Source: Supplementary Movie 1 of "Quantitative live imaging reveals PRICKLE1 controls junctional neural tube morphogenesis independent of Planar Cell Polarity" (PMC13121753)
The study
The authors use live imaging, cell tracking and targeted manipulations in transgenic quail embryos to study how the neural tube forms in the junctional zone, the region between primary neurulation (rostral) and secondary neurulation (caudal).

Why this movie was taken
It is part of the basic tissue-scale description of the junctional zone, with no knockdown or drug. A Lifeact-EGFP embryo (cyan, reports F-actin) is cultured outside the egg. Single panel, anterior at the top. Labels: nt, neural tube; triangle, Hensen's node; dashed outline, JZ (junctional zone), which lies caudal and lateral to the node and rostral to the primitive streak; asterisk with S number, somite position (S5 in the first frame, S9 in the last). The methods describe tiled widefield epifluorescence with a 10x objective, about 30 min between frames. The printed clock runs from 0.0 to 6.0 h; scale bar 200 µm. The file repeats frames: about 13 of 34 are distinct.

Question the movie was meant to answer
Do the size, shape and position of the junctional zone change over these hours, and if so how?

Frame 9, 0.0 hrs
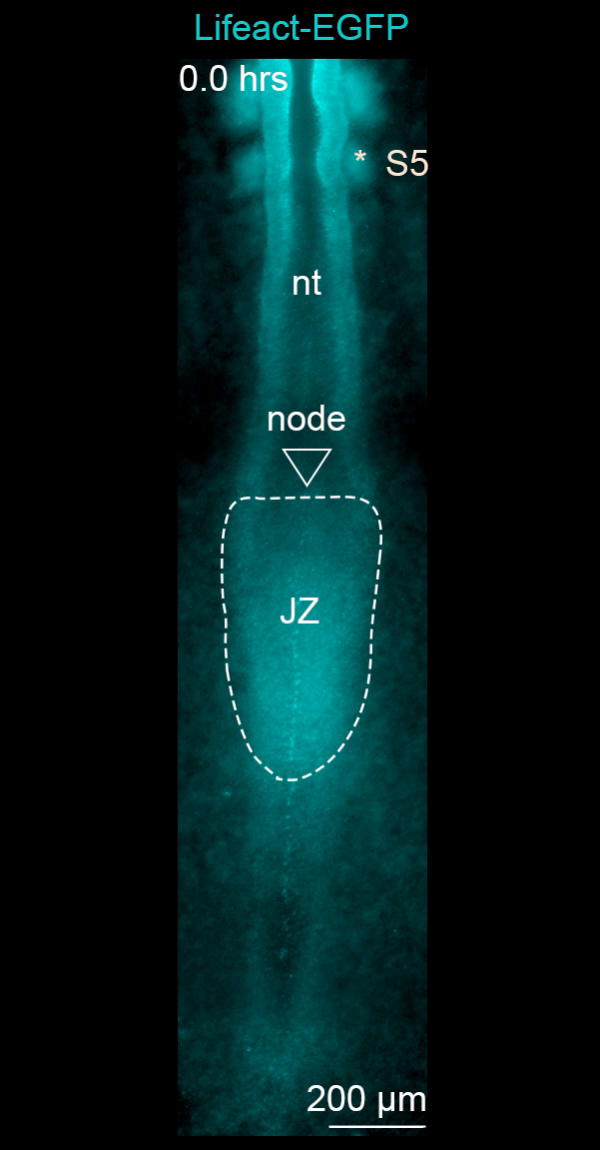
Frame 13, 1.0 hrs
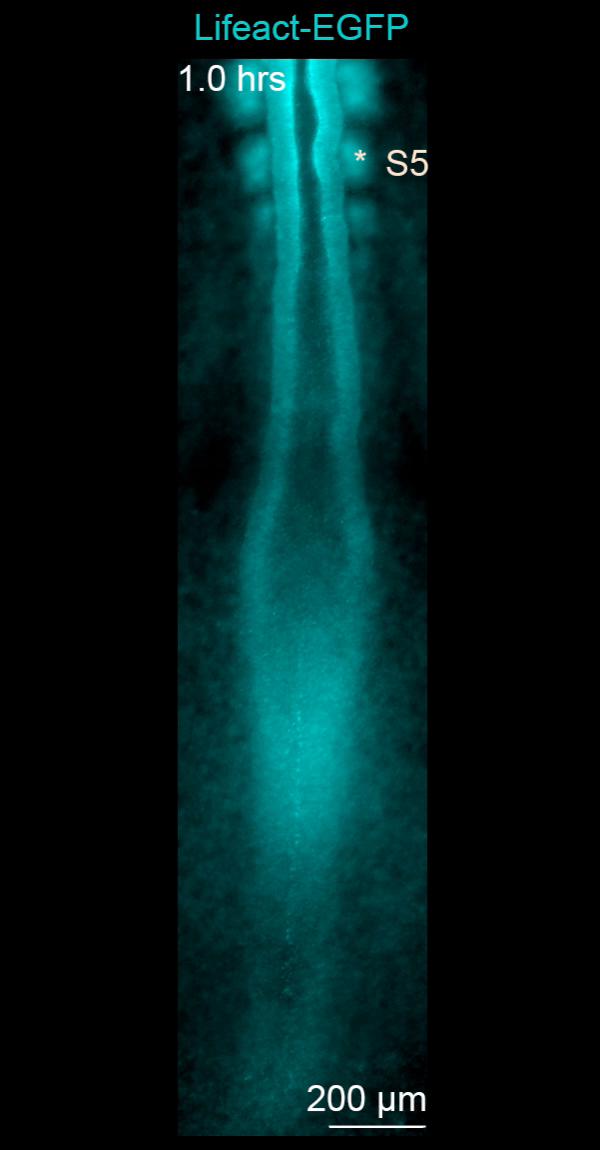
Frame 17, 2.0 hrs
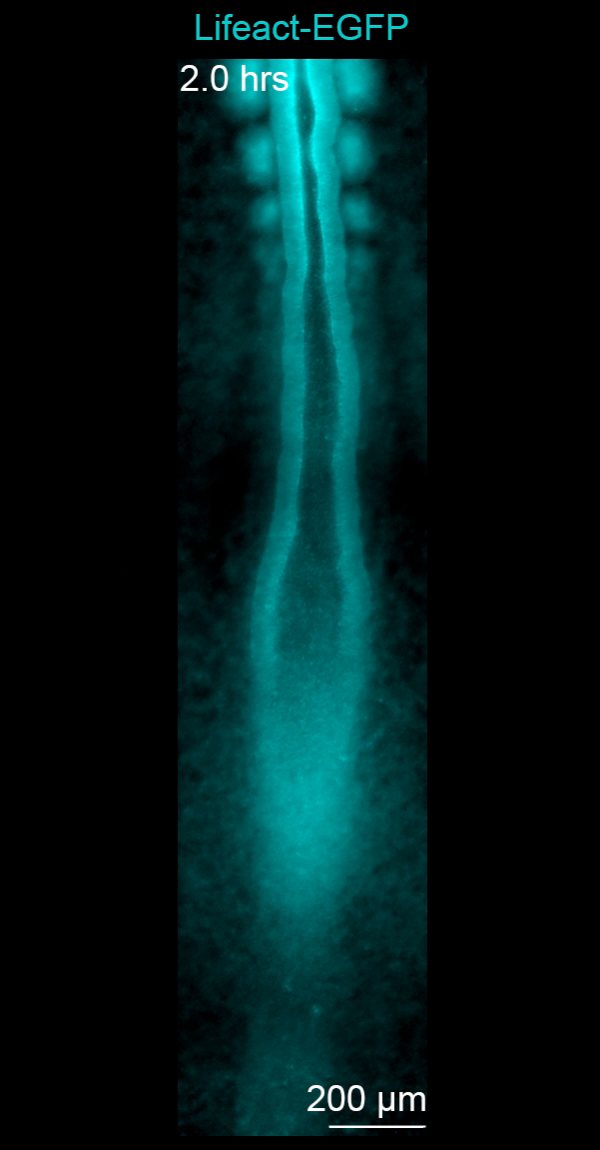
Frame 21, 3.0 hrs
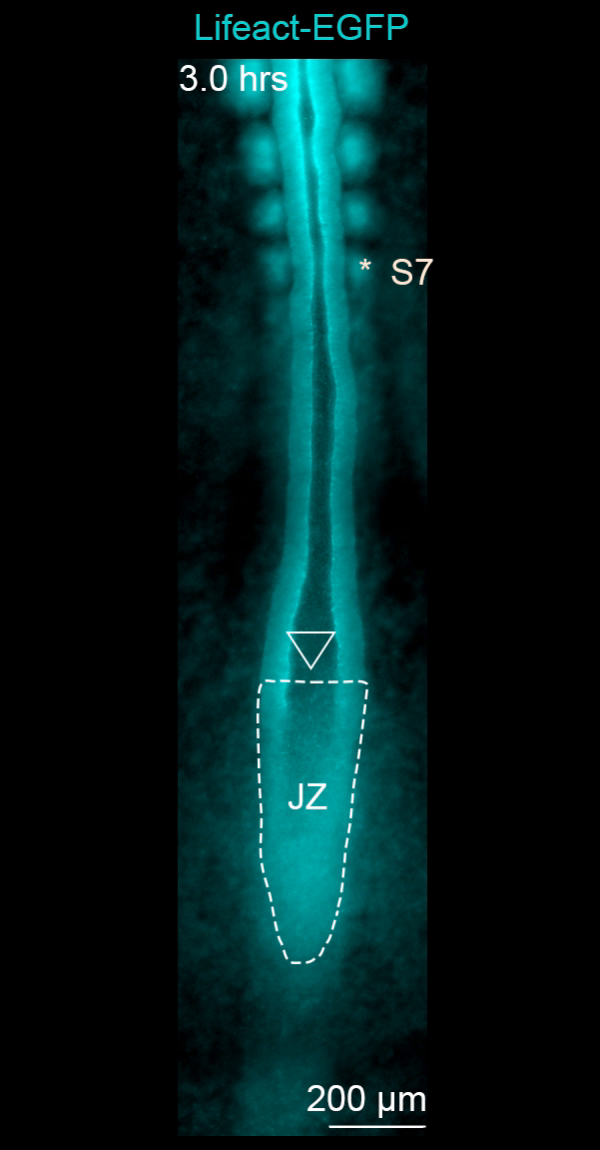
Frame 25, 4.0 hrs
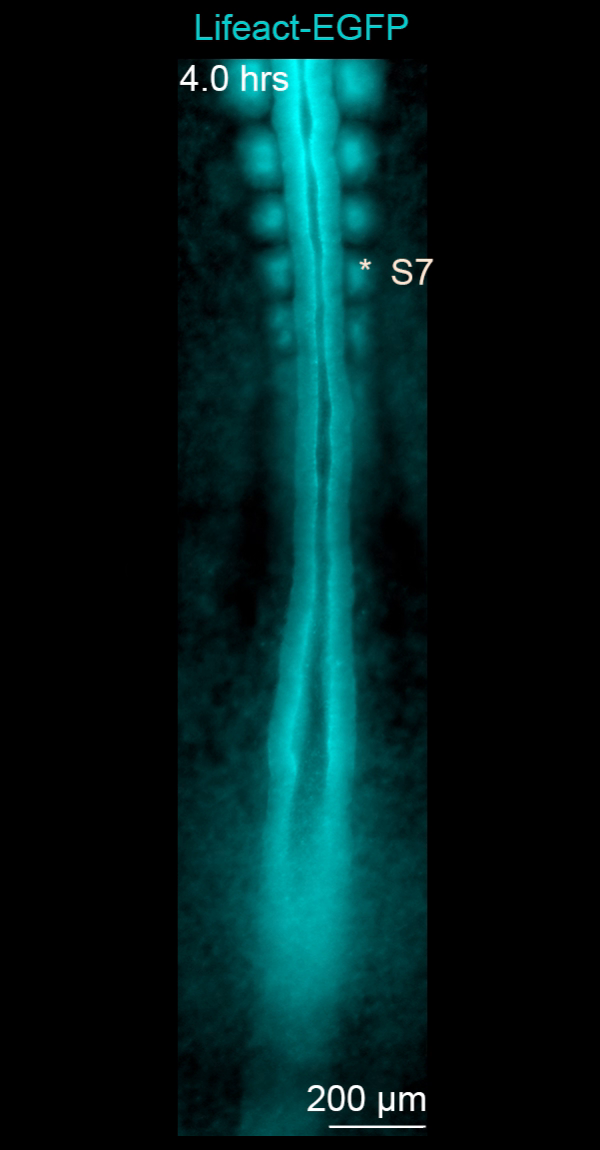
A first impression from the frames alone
The zone narrows by losing its dim lateral margins while the actin-rich core stays almost constant in width. Seen: the outlined zone goes from about 330 to 225 to 165 µm wide, while the bright Lifeact core changes only from about 200 to 180-190 µm through 5.0 h and mainly tapers at its caudal end. By the end, outline and core are nearly the same width. Inference: the zone may be two compartments, a lateral epithelium that converges and folds into wall, and a medial core that is replenished or resists convergence. Uniform convergence would narrow both in proportion. The background treats the zone as one domain. Widefield intensity mixes actin density with tissue thickness, so a thickening core could also look constant.

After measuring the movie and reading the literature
Bright midline core narrows too, not constant
In one quail embryo the zone that will join the two parts of the spinal cord seems to narrow only at its dim edges, but by a fixed measuring rule its bright middle narrows by about a fifth as well; a second embryo gave a mixed answer, and the source paper already shows that middle and sides behave differently.

The junctional zone links the part of the neural tube made by folding to the part made by hollowing a cell cord. The first reader saw its outline halve in width while the bright Lifeact core stayed nearly constant, and proposed converging margins and a core that is replenished or resists.

What could not be tested comes first. Movie 1 has no labelled cells and no depth, so neither strain nor thickness can be measured in this embryo.

Seen. The outline numbers are right (344, 235, 173 µm), but the outline is hand drawn and differs from that in Fig. 1b. Measured at matched fractions of its peak, the core narrows: 222 to 183 µm at half-maximum, -2.9 ± 0.5 % per hour, negative in 8 of 8 combinations of background rule and time window. Fixed grey levels make it look steadier because the patch brightens 11%. How much the dim skirt narrows depends on the background rule, so I make no claim about their ratio. Narrowing is strongest rostrally: -45% at 200 µm rostral to the core. The core travels about 580 µm caudally, so its width belongs to a position.

Repeat. In the one comparable control (Movie S3) the brightest 80% core stays at 162-192 µm for 5 h, as the reader claimed, while the half-maximum core narrows 332 to 250 and the skirt 406 to 287. The two control embryos disagree at that level. In the single PK1-knockdown embryo the skirt hardly narrows and the half-maximum core widens.

Inference. The core is probably the paper's medial territory. Basement-membrane gaps there measure about 215 µm (Fig. 4f) and about 230 µm (Supp. Fig. 4e), one section each. A resisting core is unlikely: core cells move medially in both published control sets (Fig. 1h, 925 cells; Fig. 2c, 806 cells; 3 embryos each), and blocking medial myosin slows lateral cells, which the authors read as ingression making space. Where compression sits is open: Fig. 1h puts most in the inner half, but Fig. 2c, starting at 7ss, is nearly linear, closer to uniform convergence. That goes against my first reading, and I withdraw it.

The medial/lateral division is in the source paper. The nearest other paper opened, PMC8260230, couples convergence to ingression in the chick streak. What remains new is a width measurement in two control embryos; the cause of any plateau is untested.

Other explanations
A. Core resists convergence. For: S3 control 80% width flat 5 h (1 embryo). Against: both track sets have core cells moving medially (Figs 1h, 2c); medial cells ingress (Fig. 3c,h); blocking medial myosin (4 embryos) cuts lateral convergence 25.7 to 11.4 µm, which the authors read as ingression making space. Likelihood 0.07.
B. Core replenished, inflow about balancing ingression. For: 90 SLUG-enhancer cells in 4 embryos start up to about 140 µm out and end near the midline (Fig. 4c,d); S3 plateau. Against: Movie 1 core narrows 18%; no flux measured. Likelihood 0.3 as a contributor, not exclusive.
C. Blur or thickness only, no biological edge. For: widefield, bell-shaped profile, no sharp edge. Against: width near the basement-membrane gaps. Likelihood 0.2 as sole cause.
D. Travelling position. Shown (about 580 µm in 6 h); a caveat for every width here, 0.9.
E. Near-uniform convergence of the sheet. For: Fig. 2c control linear; flat 80/25 ratio in Movie 1 with panel-edge background. Against: Fig. 1h not linear (R2 0.69); S3 control 80/25 ratio rises 0.41 to 0.63 in 5 h; Movie 1 ratio depends on background. Likelihood 0.25, raised from 0.1; it can hold together with medial ingression.

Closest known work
Nearest: PMC13121753 (source, opened). Same: medial, ingressing territory fed by lateral convergence. Differs: does not measure the width of the bright Lifeact patch.
Nearest other paper: PMC8260230 (opened, passages). Chick primitive streak: convergence toward the streak coupled to ingression, with limited ingression and more proliferation keeping the NMP territory. Differs: chick, streak region, starting at earlier stages, no actin width.
Left as new: only the width measurements of the patch (2 control embryos, which disagree at the 80% level); no new mechanism.
Shimokita & Takahashi 2011 (laminin-free zone, 6-somite chick) known only through the authors' reply; not opened. PMC7511600, PMC10497457 seen in search only.

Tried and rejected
Withdrawn after checking: (1) that tracks in general put compression in the core, because Fig. 2c control is near linear; (2) that core and skirt shrink by equal fractions, because the skirt slope depends on the background rule. Fixed grey-level widths set aside as a test because brightness rises 11%. First core search in S3 control jumped to the closed tube after 4 h; replaced by a constrained search. Fixed-row widths mix stages. S2, S4, S5 tracks viewed, not re-tracked.

